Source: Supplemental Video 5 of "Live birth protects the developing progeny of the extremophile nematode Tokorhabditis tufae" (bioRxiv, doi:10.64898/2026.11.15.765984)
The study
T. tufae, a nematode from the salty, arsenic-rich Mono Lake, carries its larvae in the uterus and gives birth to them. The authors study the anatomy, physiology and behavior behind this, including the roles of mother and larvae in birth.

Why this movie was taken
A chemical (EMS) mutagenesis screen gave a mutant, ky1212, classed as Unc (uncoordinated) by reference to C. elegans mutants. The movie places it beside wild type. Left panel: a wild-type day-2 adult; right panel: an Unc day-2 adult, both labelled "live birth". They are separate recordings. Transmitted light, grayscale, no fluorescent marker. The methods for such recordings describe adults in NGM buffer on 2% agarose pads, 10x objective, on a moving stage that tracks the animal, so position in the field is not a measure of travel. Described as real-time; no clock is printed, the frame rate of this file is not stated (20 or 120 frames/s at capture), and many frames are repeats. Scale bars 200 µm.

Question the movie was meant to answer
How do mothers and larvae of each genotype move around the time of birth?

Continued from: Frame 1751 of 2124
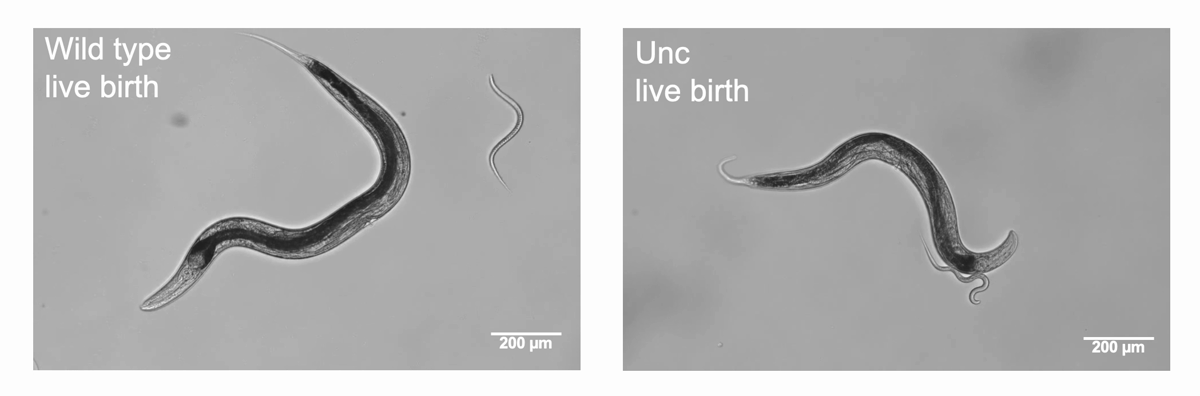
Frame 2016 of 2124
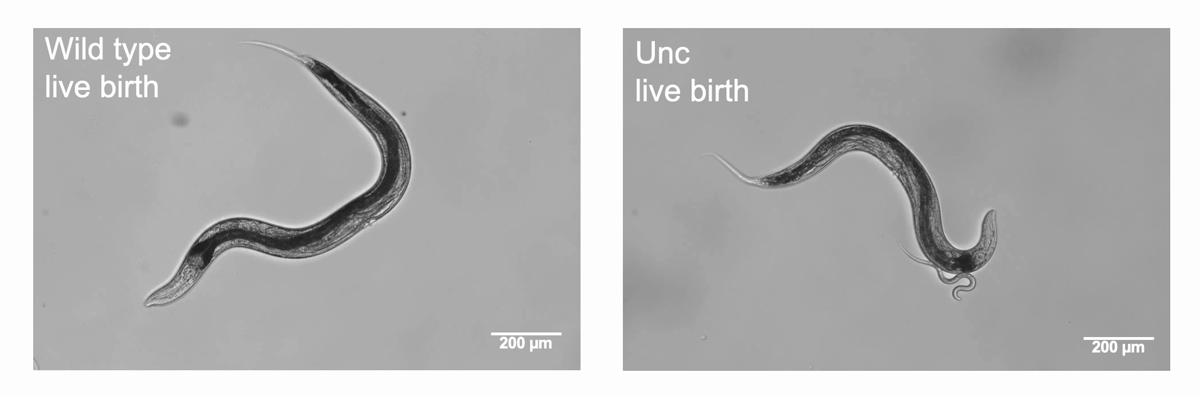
The wild-type larva swims out of the field again, still curving along its body as it goes: it is half out by frame 1795 and gone by 1839. Its mother moves mainly her snout, turning it slightly dorsally, while her trunk stays nearly still.

The Unc larva hardly travels. It keeps its leading end in a tight S-shaped loop beside its mother's head, but its tapered end now stands farther from her ventral wall. That makes adhesion of the tail tip a weaker explanation for its failure to leave, although its middle still touches her. Small, persistent bends that fail to travel along the body remain the likelier cause.

The Unc mother tightens her dorsal snout hook by frame 1883, then straightens the snout as the bend deepens farther back around the pharynx. Her mid-body and tail bends shift tailward with it, by about 45–55 µm, and her tail spike uncurls. She is therefore passing a slow bend from head to tail, the forward direction in C. elegans, so at this pace her trunk coordination is not visibly broken. Neither mother delivers again.

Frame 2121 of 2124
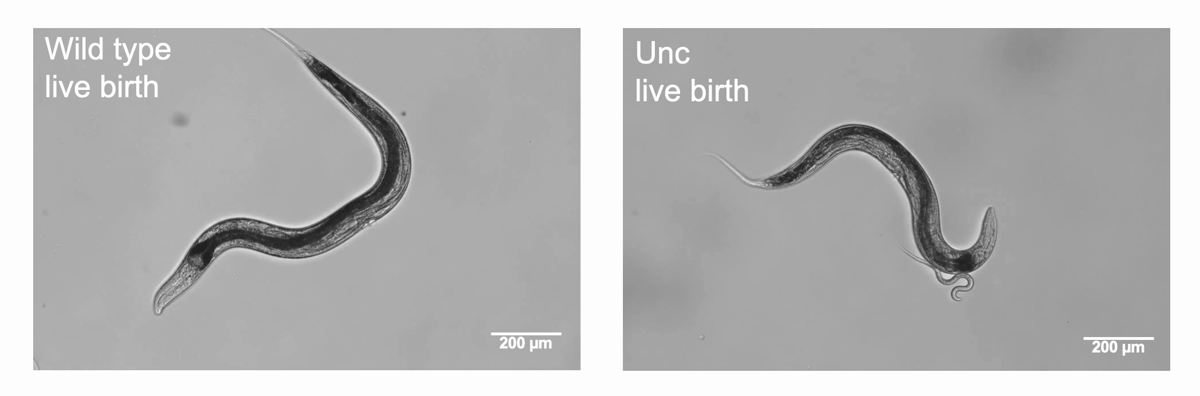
The mutant's remaining brood is shifting inside the uterus while its mother's trunk holds still. Just headward of her vulva, fine lengthwise outlines rearrange, and by frames 2103–2121 a narrow body stands out along the ventral wall, with the dark gut beside it looking narrower. Unborn Unc larvae probably wriggle or slide there, although uterine squeezing or gut movement could also shift these outlines. None reaches the outside.

The newborn Unc larva keeps its tight S-shaped loop and its contact with her, so it ends the recording without leaving, whereas the wild-type larva swam away. The wild-type mother again moves mainly her ends: her snout turns into a small ventral hook, and her dorsally bent tail spike straightens.

Overall, this pair suggests that ky1212 permits emergence but impairs the larva's coordinated swimming and departure. The wild-type mother delivered with a still trunk, whereas the mutant's trunk began a slow headward bend after her larva had started to protrude. One birth each cannot separate maternal from larval force.

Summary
In *T. tufae*, embryos hatch in the uterus, and larvae leave through the mid-ventral vulva. Body-wall muscle moves mother and larva separately, so birth can draw on both. No clock is shown, so times are frame numbers; playback starts near 65 after a held image. Both mothers begin with elongated young beside the gut. By 451 both bend mainly their heads, and in the wild type a rounded outline, probably a folded larva, advances headward of the vulva. The Unc larva shows first, at about 597–601, and is fully out near 641. The wild-type larva shows at about 621 and is free by 629, then passes repeated bends along its body (953–1096) and swims out of view after 1317. A wild-type larva, perhaps the same one, passes again at about 1549–1839, with one head-to-tail bend about every 50 frames. The Unc larva slides headward along its mother until about 926, then keeps bending, mostly at its leading end, and is still beside her head at 2121. The Unc mother's trunk bends move headward from about 609–621 until about 1250, then slowly tailward; the wild-type mother's trunk is still at birth and her bends later creep tailward (766–1751). Neither delivers a second larva.

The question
The movie answers this partly. The larvae differ clearly: the wild-type newborn swims with travelling bends and leaves (953–1317), while the Unc newborn makes small bends that form and open in place, is not paralysed, and never leaves (1225–2121). Its emergence also takes longer in frames (about 40 against 8). The mothers differ less. The wild type keeps her trunk still during emergence, whereas the mutant's trunk starts a headward, reversing-type bend once her larva protrudes. Both can pass slow bends along the trunk, so the mother's Unc defect is not clear here. With one birth per genotype and uncertain playback timing, the movie cannot show how often birth succeeds or which force drives it. In another recording from this study a larva emerges from an SDS-killed adult, so live maternal muscle is not always needed.

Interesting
1. The wild-type mother's trunk is still while her larva emerges; the mutant's moves headward just after hers begins to. In *C. elegans*, VC motor neurons slow locomotion during egg release (PMC5142809), so stillness could be birth-related and lost in the mutant, or the slow larva could provoke a reversal. The order of events is clear, the cause unknown. Test: track posture through many births, including Unc mothers with wild-type larvae and the converse if crosses allow.

2. Uterine outlines rearrange headward of the vulva before the wild-type birth (313–561) and late in the mutant without a birth (2103–2121). Larvae may move towards the exit, with vulval opening as a separate gate. Confidence is moderate for movement, low for gating. Test: image the uterus at high magnification with calcium reporters in vulval and uterine muscle, and immobilise mother or larvae selectively.

3. The Unc newborn travels along its mother early (661–926), then stalls while its leading hook opens and re-forms with little change behind it. Her surface may give it traction, or her moving trunk may carry it, while faulty propagation or contact prevents escape. The stall is clear, its cause uncertain. Test: measure curvature waves in Unc larvae isolated in fluid and beside immobilised wild-type mothers.

